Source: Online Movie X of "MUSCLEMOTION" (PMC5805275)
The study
The authors develop and test an ImageJ tool that measures contraction from changes in pixel intensity between video frames. They apply it to single heart cells, cell monolayers, engineered tissues, zebrafish hearts and human echocardiograms.

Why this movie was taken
It is the in vivo zebrafish example; the transparent animal lets the contracting heart be filmed directly. The study used wild-type and gnb5a/gnb5b double loss-of-function mutant embryos, at baseline and after carbachol (used to test the response to parasympathetic activation). Which genotype and condition this file shows is not stated. It is a single greyscale panel, apparently transmitted light, with no fluorescent marker, label, clock or scale bar. Frame interval and pixel size are not given. The file has 1539 frames but only about 385 distinct images, so many frames are repeats.

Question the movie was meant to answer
How does the heart move over time in the living embryo, and what are the rate and rhythm of its beating?

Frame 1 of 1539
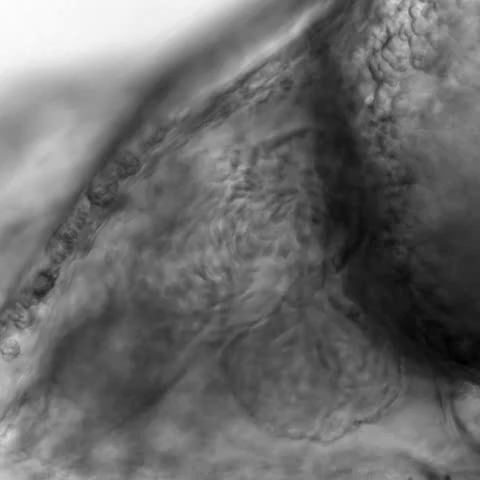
The heart of a living zebrafish embryo is being filmed through transparent tissue, with contrast from differences in how cells and fluid refract light. The most distinct chamber is a rounded sac with a thin, scalloped wall bordering clearer space, probably the pericardial cavity. I read it tentatively as the atrium. The larger chamber joined to it through a narrow neck is filled with distinct blood cells, reaches toward the body wall and would then be the ventricle. By 3 days zebrafish hearts have looped to place the atrium dorsally (PMC2291041), but this embryo's orientation is uncertain. The large, dark, rounded mass beside both chambers is probably yolk.

In zebrafish generally, pacemaker cells at the venous pole excite the atrium, conduction pauses at the atrioventricular canal, and the ventricle then contracts (PMC7914448). Calcium entering the cardiomyocytes drives each contraction.

The study probes control of this rhythm. Carbachol mimics acetylcholine at muscarinic receptors, whose Gi/o signalling opens GIRK potassium channels and slows the pacemaker. Gβ5, encoded by gnb5a/b, works with R7 RGS proteins to end that signal. In related work carbachol slowed gnb5-knockout hearts strongly but wild-type hearts little (PMC6679373). This embryo's genotype and treatment are unknown.

The sac's puckered wall and pale, cell-poor lumen suggest it has just emptied, but one frame cannot establish the phase of the beat, its rate or its rhythm.

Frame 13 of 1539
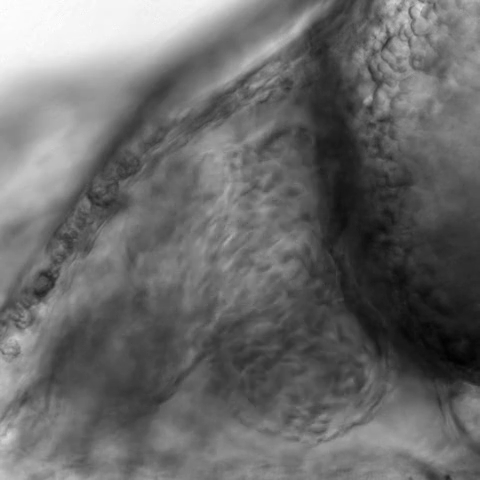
The atrium is relaxing and refilling while the full ventricle begins to contract. The puckered neck between the chambers loosens within the first few frames. The atrium's lumen then darkens steadily as blood cells pack into it, and the grain of those cells drifts away from the yolk, so blood probably enters from the yolk side, where the veins should reach the heart. The atrium's outer contour changes little, so filling shows mainly as an expanding lumen inside a thinning wall; tissue moving through focus could contribute.

In the ventricle the blood cells start to drift away from the yolk and the yolk-side wall begins to draw in, by roughly frame 10. That wall movement is probably the onset of ventricular systole. The two chambers therefore seem to work in opposite phases, as expected when conduction through the atrioventricular canal delays the ventricle.

In cardiomyocytes generally, calcium reuptake by SERCA and extrusion by sodium–calcium exchange let myosin release actin, so the atrial wall can yield to incoming blood. Chamber identity remains provisional, and less than one cycle gives no rate or rhythm.

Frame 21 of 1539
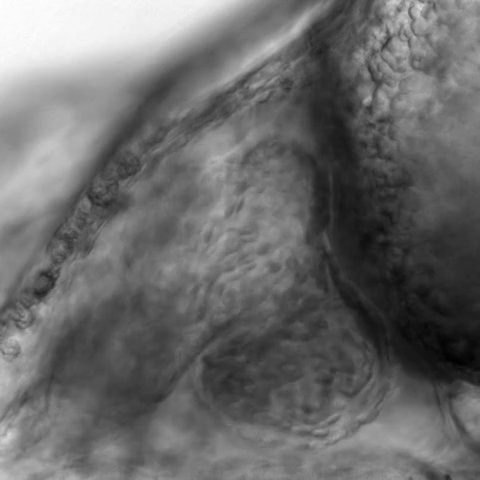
The ventricle is contracting while the atrium goes on filling. The chamber reaching toward the body wall draws in progressively: its rounded top descends and its yolk-side wall pulls away, exposing a thin membrane still lying along the yolk. Its blood cells drift away from the yolk and become sparser, consistent with ejection toward the side facing away from the yolk. The outflow tract itself is not resolved there.

The atrium bulges outward on the side away from the yolk, and its contents darken as more cells enter the light path. Its cells also drift away from the yolk, which suits venous inflow from that side. The mean motion shows no clear stream from ventricle into atrium, although a small backflow through the canal cannot be excluded because the junction itself is moving the same way.

Ventricular contraction is gradual, not abrupt. In 3-day zebrafish hearts, ventricular flow is likewise slow and steady during systole (PMC8284633). The oblique border between the chambers sharpens, perhaps because the atrioventricular canal is closed; valve leaflets are not resolved.

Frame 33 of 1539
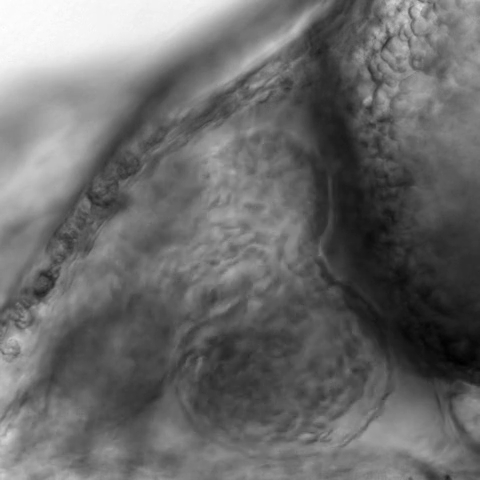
The ventricle finishes contracting and starts to relax, while the atrium reaches its largest volume of the cycle so far. The ventricle's yolk-side wall is drawn in furthest near frame 30. It then turns, its rounded top rises slightly and the wall edges back toward the yolk, before the atrium has begun to empty. This early re-expansion is probably elastic recoil as the cardiomyocytes relax; some blood may already be entering, but no inflow can be traced.

The atrium meanwhile widens in both directions. Its irregular, partly pale interior becomes an evenly grainy, rounded lumen, consistent with blood cells spreading through the whole cavity as the wall stretches. A paler rim separates the cells from its outer contour. Filling of the atrium therefore spans the whole of ventricular contraction, so it works as a reservoir for venous blood. In hearts generally, stretching atrial sarcomeres strengthens the next atrial contraction.

New folds gather at the junction between the chambers, perhaps in the wall of the atrioventricular canal, but valve leaflets are not resolved. The atrium has not yet clearly contracted, so one full cycle is still incomplete.

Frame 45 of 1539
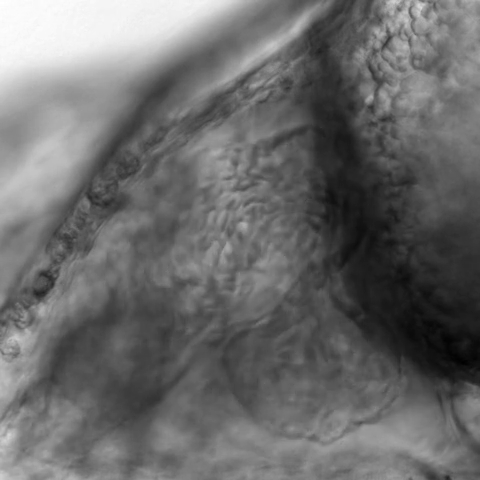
The atrium now contracts and throws its blood into the relaxing ventricle. Its wall away from the yolk moves in quickly first, while the opposite side shifts little. The dark pool shrinks and pales, and its cells are smeared into streaks that run through the neck on the yolk side and curl into the ventricle, consistent with a fast inflow jet. The atrial wall then puckers into scallops around a smaller lumen, probably because shortening cardiomyocytes make a thin wall buckle.

The ventricle swells into the yolk-side space over the same few frames and fills with distinct cells, and its rounded lower edge comes to bulge against the atrium. Blood passing from one chamber to the other explains both changes, which settles which is atrium and which is ventricle. Rapid flow during ventricular filling has also been measured in other zebrafish hearts (PMC8284633). Valve leaflets are not resolved, so the competence of the canal cannot be judged.

The heart has nearly returned to its state at frame 1, so that frame showed a just-emptied atrium and a full ventricle. One cycle spans roughly 45 movie frames, but the unknown frame interval prevents conversion to beats per minute, and one cycle says nothing about rhythm.

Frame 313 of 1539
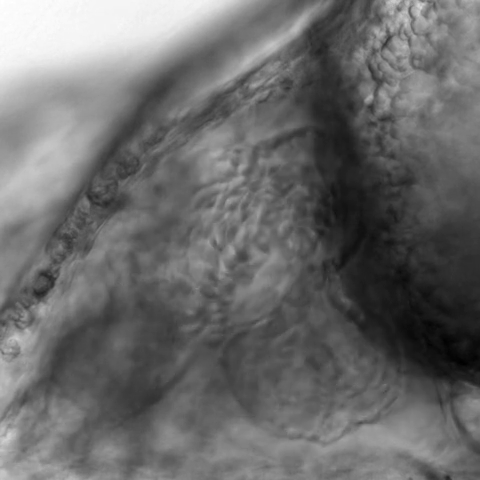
The heart is still beating in the same sequence, with atrium and ventricle coupled one to one. From the emptied state, the atrium refills and darkens with blood cells while the ventricle contracts and draws away from the yolk. The ventricle then starts to re-expand shortly before the atrium contracts. Atrial filling takes most of the cycle, whereas atrial emptying is abrupt: the full, dark atrium blurs and empties within about a quarter of it, leaving the same scalloped wall and a ventricle newly full of distinct cells.

Six further atrial contractions occur in this interval, none missing, spaced 44 to 45 movie frames apart. Each is preceded by a ventricular contraction of similar size. That points to a steady pacemaker with dependable atrioventricular conduction. Similar filled and emptied outlines suggest no obvious loss of contraction or chamber dilation.

Steadiness alone reveals neither genotype nor carbachol exposure, since a slowed pacemaker can also be regular.

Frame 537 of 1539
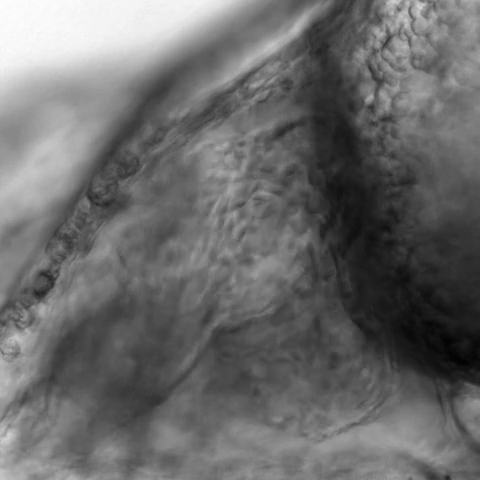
The heart keeps its steady alternating beat. The atrium has just passed its emptied state and is reopening to take in blood, slightly later in the beat than in the previous frame, while the ventricle is full and about to contract. Five more atrial contractions fall in this interval, 44 to 45 movie frames apart, each with one ventricular contraction.

In the latest beat the ventricle squeezes down over nearly half the cycle while the atrium accumulates a dark, cell-rich pool. The ventricle's yolk-side wall begins to move back out a few frames before the atrium contracts, so early relaxation again precedes atrial emptying. Atrial contraction then blurs and clears the pool within about ten frames, and most of the ventricle's filling happens during it. The ventricle therefore depends mainly on the atrial stroke for filling here, with a smaller contribution from its own relaxation.

The pause between atrial emptying and the next ventricular contraction suits slow conduction through the atrioventricular canal. Chamber excursions look unchanged, so there is no visible sign of weakening contraction or failing conduction. Absolute rate and carbachol status remain unknown.

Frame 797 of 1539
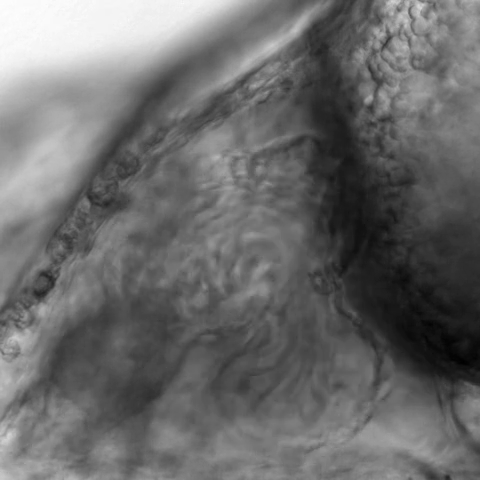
The atrium is caught in mid to late contraction, on the same beat as before. Within about six movie frames its dark, cell-packed lumen turns pale, and its contents draw out into curved streaks sweeping through the neck into the ventricle. These are probably fast-moving blood cells. A puckered knot appears on the yolk side of that neck only around atrial emptying and is smoothed out during filling, so it is probably atrial or canal wall bunching as it shortens; a fold of developing valve tissue is another possibility.

The ventricle re-expands against the yolk over the same few frames, and its blood cells form swirling arcs. These fit an inflow jet turning inside the chamber, because they appear just as the streaks arrive from the atrium. As in the previous beat, the ventricular wall began to move outward a few frames before the atrium emptied.

Six atrial contractions, including this one, have occurred since the last note, 44 to 45 movie frames apart, with one ventricular beat per atrial beat. Rhythm and chamber excursion look unchanged.

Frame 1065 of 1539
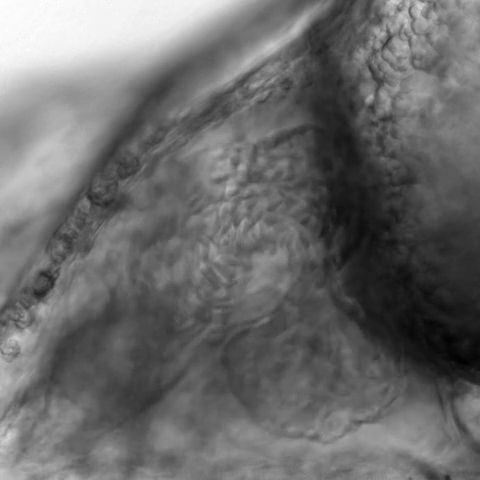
The heart has just completed another atrial contraction, and its working state appears unchanged. The atrium's scalloped wall surrounds a small, pale lumen, while the ventricle is full and its rounded lower edge presses against the atrium. Blood cells that were smeared into arcs during the inflow are again distinct in the ventricle, so flow there has probably slowed as the atrium stops shortening and before the ventricle contracts.

Ventricular filling again has two stages. The wall first moves a little way back toward the yolk while the atrium is still full, probably as the muscle relaxes; the atrium then contracts and supplies most of the volume. Atrial filling, by contrast, runs on through the whole of ventricular contraction.

Comparing the same phase of atrial emptying, the knot beside the neck returns almost identically, but the streaks take a different course. This strengthens the reading of the knot as folded wall or canal tissue and the streaks as moving blood cells, although a slight phase mismatch could contribute.

The cycle remains about 44 movie frames, and six beats fall in the interval. These beats show no progressive slowing or atrioventricular block, but do not reveal carbachol exposure or genotype.

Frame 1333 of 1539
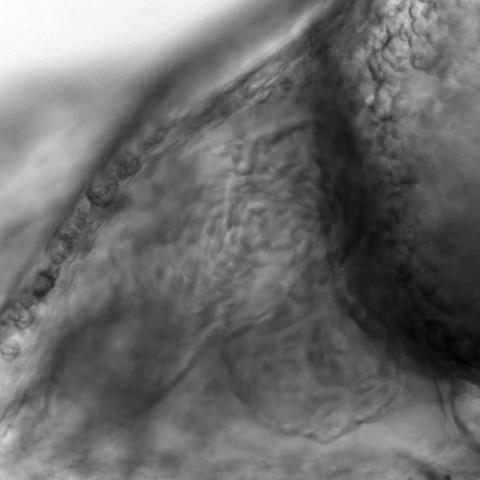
The atrium has finished emptying and is just starting to relax, a little later in the beat than in the previous note. Its puckered neck is loosening, and the full ventricle's rounded lower edge is already less distinct against it. The heart's working state is otherwise unchanged.

The beat just followed shows blood being handed from one chamber to the other. While the ventricle contracts, its own blood cells become sparser as the atrium becomes densely packed from its venous side. The atrium then empties abruptly, streaks pass through the neck, and distinct cells crowd the ventricle. That order supports net forward flow, although single cells cannot be tracked. The full atrium's dark lumen is ringed by a paler rim, probably its stretched wall. The folded knot beside the neck returns briefly during emptying.

The cycle lasts about 44 movie frames, and six beats fit this interval. The slightly later phase is about one frame, within the timing uncertainty, so it is not evidence of irregular pacemaking. Atrioventricular coupling is preserved with no obvious fatigue, but genotype and carbachol exposure cannot be identified.

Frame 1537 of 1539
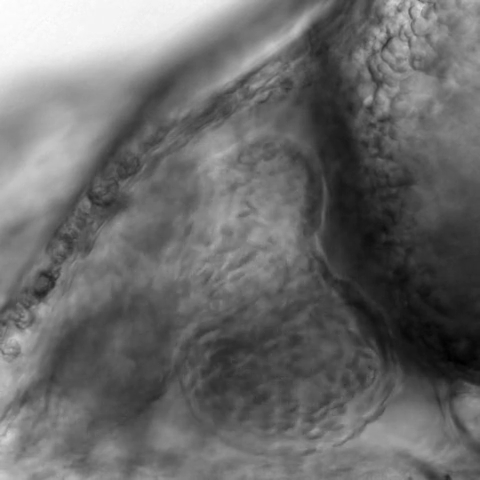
The movie ends with the atrium almost full and the ventricle squeezed down, just before the next atrial contraction. The atrium's lumen is rounded and dense with blood cells inside a paler wall, while the ventricle has pulled away from the yolk, leaving the thin membrane beside it exposed.

In this last beat, atrial emptying takes only about ten of 44 movie frames, and the ventricle does most of its re-expanding during it. The atrium begins to darken again before the ventricle narrows, so its early refilling coincides with its own relaxation. It continues to widen throughout ventricular contraction, which lasts about twice as long as atrial emptying.

The emptied atrium of frame 1333 returns almost exactly four 44-frame beats later. Across the movie 34 atrial contractions occur, at intervals of 43.4 to 45.0 frames with a mean of 44.3, and a ventricular contraction precedes each one. The beat neither slows nor weakens. This indicates a regular pacemaker and dependable conduction over this short recording, but absolute rate, genotype and carbachol exposure remain unknown.

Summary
The two-chambered heart of this zebrafish embryo moves blood by alternating contractions. At frame 1 the atrium is emptied and puckered and the ventricle is full. The ventricle then contracts gradually, over nearly half the cycle, and is narrowest near frame 30. The atrium refills throughout, with cells drifting in from the yolk side. The ventricle starts to re-expand, and a few frames later the atrium contracts abruptly, emptying in about ten frames. Streaks of blood pass through the neck and swirl into the ventricle, which is full again near frame 45. Slow systolic and rapid diastolic ventricular flow also occurs in other zebrafish hearts (PMC8284633).

In zebrafish generally, pacemaker cells at the venous pole set this sequence and a pause at the atrioventricular canal delays the ventricle (PMC7914448). Neither is imaged here. Chamber identity rests on flow direction and timing, not on a marker.

The same cycle recurs to the end: 34 atrial contractions, none missing, with no slowing or weakening.

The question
The movie answers most of this. Movement is clear: the atrium fills while the ventricle contracts, then empties into it. Rhythm is clear: beat intervals average 44.3 movie frames and range from 43.4 to 45.0, and a ventricular contraction precedes each of the 34 atrial contractions, so no beat is dropped. Rate in beats per minute would be 60 × true frames per second ÷ 44.3. Related work on gnb5-knockout fish filmed hearts at 150 frames per second for 10 s (PMC6679373). At that speed this file would last 10.3 s and the heart would beat about 200 times per minute, but that is a guess. Neither genotype nor carbachol exposure can be inferred: a knockout at baseline and a wild type that barely responds to carbachol could both look regular.

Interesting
1. The ventricle begins to re-expand about four frames before the atrium starts to empty, in every beat (frames 30–37, 514–526). Elastic recoil may draw in atrial blood, or some blood may leak back from the outflow tract. The timing is certain, the source is not. High-speed tracking of labelled blood cells at the canal and outflow would separate these.

2. The atrium fills throughout ventricular contraction (frames 8–30). Cell drift suggests venous inflow from the yolk side, but a small backflow through the canal could add to it; reversing flow there is pronounced on days two and three (PMC2773122). This embryo's age is not stated. Imaging labelled cells and valve tissue together would show whether the canal seals.

3. A pale rim separates the blood from the outer contour of the full atrium (frames 33, 1537), and it widens on the yolk side as the atrium empties (frames 793–796). It could be myocardium, cardiac jelly, cell-free plasma or a sliver of pericardial space. Myocardial and endocardial reporters, imaged together, would show what fills it.

